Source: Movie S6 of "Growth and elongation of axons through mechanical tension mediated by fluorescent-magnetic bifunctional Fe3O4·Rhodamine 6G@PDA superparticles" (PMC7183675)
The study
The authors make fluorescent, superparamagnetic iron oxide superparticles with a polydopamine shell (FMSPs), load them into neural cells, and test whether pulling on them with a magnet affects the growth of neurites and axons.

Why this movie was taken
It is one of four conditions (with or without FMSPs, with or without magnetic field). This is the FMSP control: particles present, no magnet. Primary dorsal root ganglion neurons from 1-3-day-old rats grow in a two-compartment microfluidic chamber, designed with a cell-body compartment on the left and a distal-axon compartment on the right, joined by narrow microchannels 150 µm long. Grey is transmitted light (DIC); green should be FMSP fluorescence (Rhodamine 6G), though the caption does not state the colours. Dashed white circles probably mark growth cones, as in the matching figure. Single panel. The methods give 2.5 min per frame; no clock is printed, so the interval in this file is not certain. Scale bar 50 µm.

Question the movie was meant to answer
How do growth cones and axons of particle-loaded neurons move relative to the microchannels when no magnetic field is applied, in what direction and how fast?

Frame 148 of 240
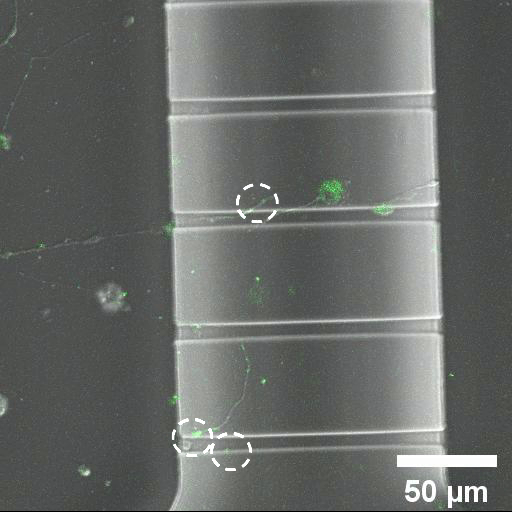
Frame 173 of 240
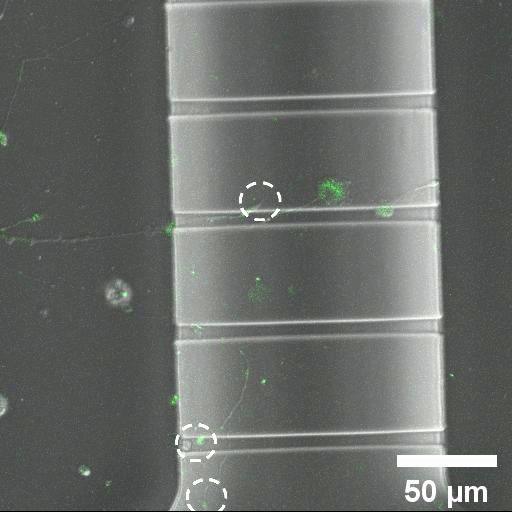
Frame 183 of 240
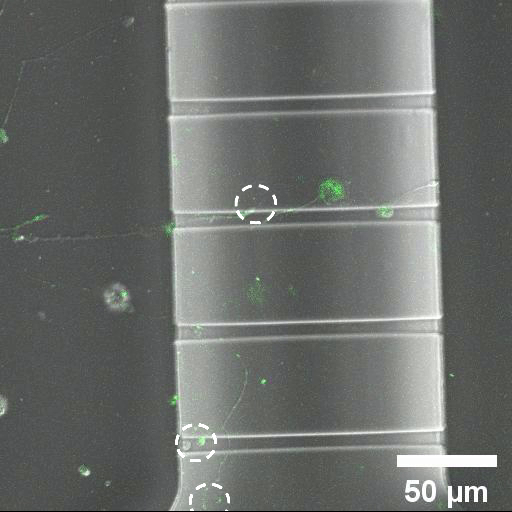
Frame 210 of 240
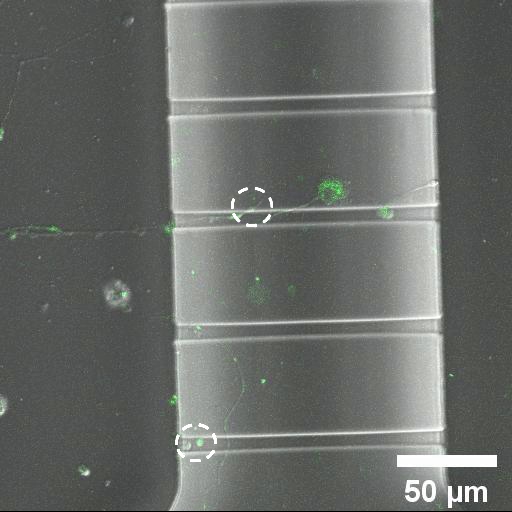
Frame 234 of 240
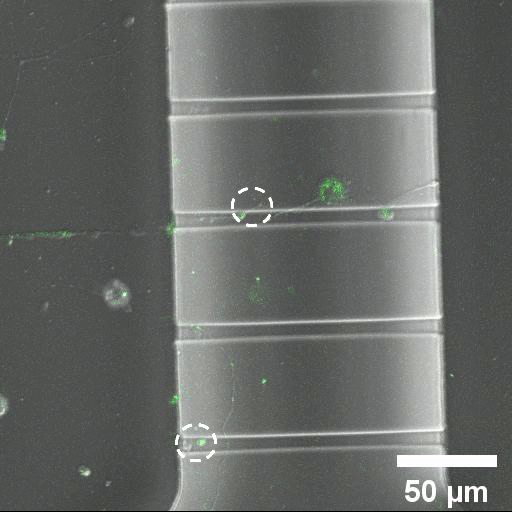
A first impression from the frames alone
Cargo empties backward from a process that barely shortens, then refills it before growth resumes. Seen: the FMSP front backs up about 15 µm while the thin process shortens only about 5 µm. Signal then streams forward again and the tip advances to a swollen end by about frame 203. Established: endosomes move both ways on axonal microtubules. Inference: a collective reversal of particle-filled endosomes, perhaps tied to a change in the tip, could precede the pause and restart. If so, FMSP position is a poor proxy for cone position, which affects any displacement measured from the fluorescence.

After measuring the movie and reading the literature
Growth-cone contents slide back, then return
In one particle-loaded sensory neurite with no magnet, the particle-filled swelling at the tip slid back about 16 µm, leaving a thin thread that shortened only about 5-9 µm, and particles later ran back along that thread to an advancing tip, most likely ordinary growth-cone retraction and regrowth.

What cannot be tested comes first: these files have no membrane, actin or microtubule label, and green is overlaid on the grey image, so the mechanism is inferred. The event comes from 1 process in 1 movie, with 2 cargo retreats, 1 of them with a measurable tip.

With no magnet, a loaded neurite in the cell-body compartment advances with a green swelling at its tip until about frame 181. The green front then withdraws 16 µm, from x=47 to x=15 px, by frame 189. A thin grey thread stays ahead of it, well above background (ridge 8-12 against 1.1-1.7). The thread shortens too: 8-9 µm by the ridge filter, perhaps only 5 µm if a fainter end visible in the red channel is counted. The first reader's observation is therefore largely right, with the tip retreat uncertain. Signal is roughly kept, bead drift is about a pixel or less, and the movement exceeds the 16-px colour blocks.

From frames 193-196 the thread end lengthens and green runs along it; a rounded tip forms by 200 and reaches 67 px by 203. The old blob stays behind for some frames, so this is a transfer. A second retreat and return follows at frames 210-229, now lying on the main neurite.

The reader proposed a collective reversal of endosomes. I favour ordinary growth-cone retraction leaving a thin remnant, with particles as passengers (about 0.65): the tip shortens as well, and the cargo moves as a compact body at about 0.9 µm/min. Retraction fibres and regrowth along remnants are in PMC3705140; retractions of similar size are in PMC5741660. Against this, the cargo goes two to three times as far as the tip, the brightness peak slips back slightly while the tip still creeps forward, the return is a transfer, and my attempt to see the cone body apart from green failed. Endosome reversal (about 0.2) stays open. A wave or the bridge to the neighbouring neurite could be the trigger; a faint swelling does approach from behind, but slowly.

Elsewhere, the clear thread-ahead gap was seen in 0 of 3 other movies sampled; S5 shows one cone with cargo and tip withdrawing together, and S8, without particles, a receding cone.

Fig 7 and the passages read do not report it. The reader's practical point holds for this process: green trailed the tip by 8-12 µm. But the paper timed axons crossing channels, including unlabelled ones, and this process is outside the channels and uncircled, so no published rate is shown to be affected. A new example of familiar behaviour; low interest.

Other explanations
(1) Collective reversal of particle-filled endosomes inside a process that barely shortens (the reader's view): about 0.2. For: widening gap, possible cargo stall before the tip turned, refill as a transfer. Against: tip shortens, motion slow and compact. Not excluded: no independent marker of the cone body.
(2) A growth-cone-like wave meeting the cone: about 0.1. For: PMC5741660 reports cone retractions of 15-20 µm, merging and re-advance; a faint swelling comes from behind, x about 2 to 15 px over frames 173-181; green total rises later. Against: about 0.3 µm/min against 2.2 µm/min; no actin label; hippocampal neurons. This may also act as the trigger within the main explanation.
(3) Contact with the neighbouring neurite at a bridge near x=15 (frames 182-190): possible trigger, not separable from the others.
(4) Focus, bleaching, drift or compression: about 0.05. Against: roughly kept signal, small bead drift, a second retreat.

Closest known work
Nearest, PMC3705140 (opened passages): pull retraction leaving retraction fibres in NG108-15 cells; its introduction cites retractions of 10-80 µm over 2-15 min and regrowth along neurite remnants. Same: body withdraws, thin remnant, regrowth. Differs: cell line, actin and microtubule labels, no particles.
PMC5741660 (opened passages): hippocampal cones retract 15-20 µm to meet actin waves (2.2 µm/min), then advance. Same: size and cycle. Differs: no wave shown here.
PMC11524947 (opened passages): docked organelles move in bulk with the axonal cytoskeleton in sensory neurons. Differs: forward flow.
PMC4674899 (abstract only): dynein-driven nanoparticle endosomes; single-endosome scale.
PMC7183675 (source, passages opened): bidirectional transport only.
Left as new: only an FMSP-filled DRG example, n = 1 process, of cargo withdrawing further than the visible tip and returning along the thread.

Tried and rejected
Raw luminance maximum for the tip failed because beads raised the threshold. The oriented ridge filter fails at frames 182, 202-203 and from 204 on, when the main neurite enters the band; those values were not used, and it may miss the faint thread end. The dark-shading test gave noise. Viewing other sites in the main movie gave no second clean independent process. Sampled crops of S3 and S5 gave no clear thread-ahead case beyond the S5 event. My first draft called the reader's 5 µm too low; the fainter thread end seen in a check means that is not established.

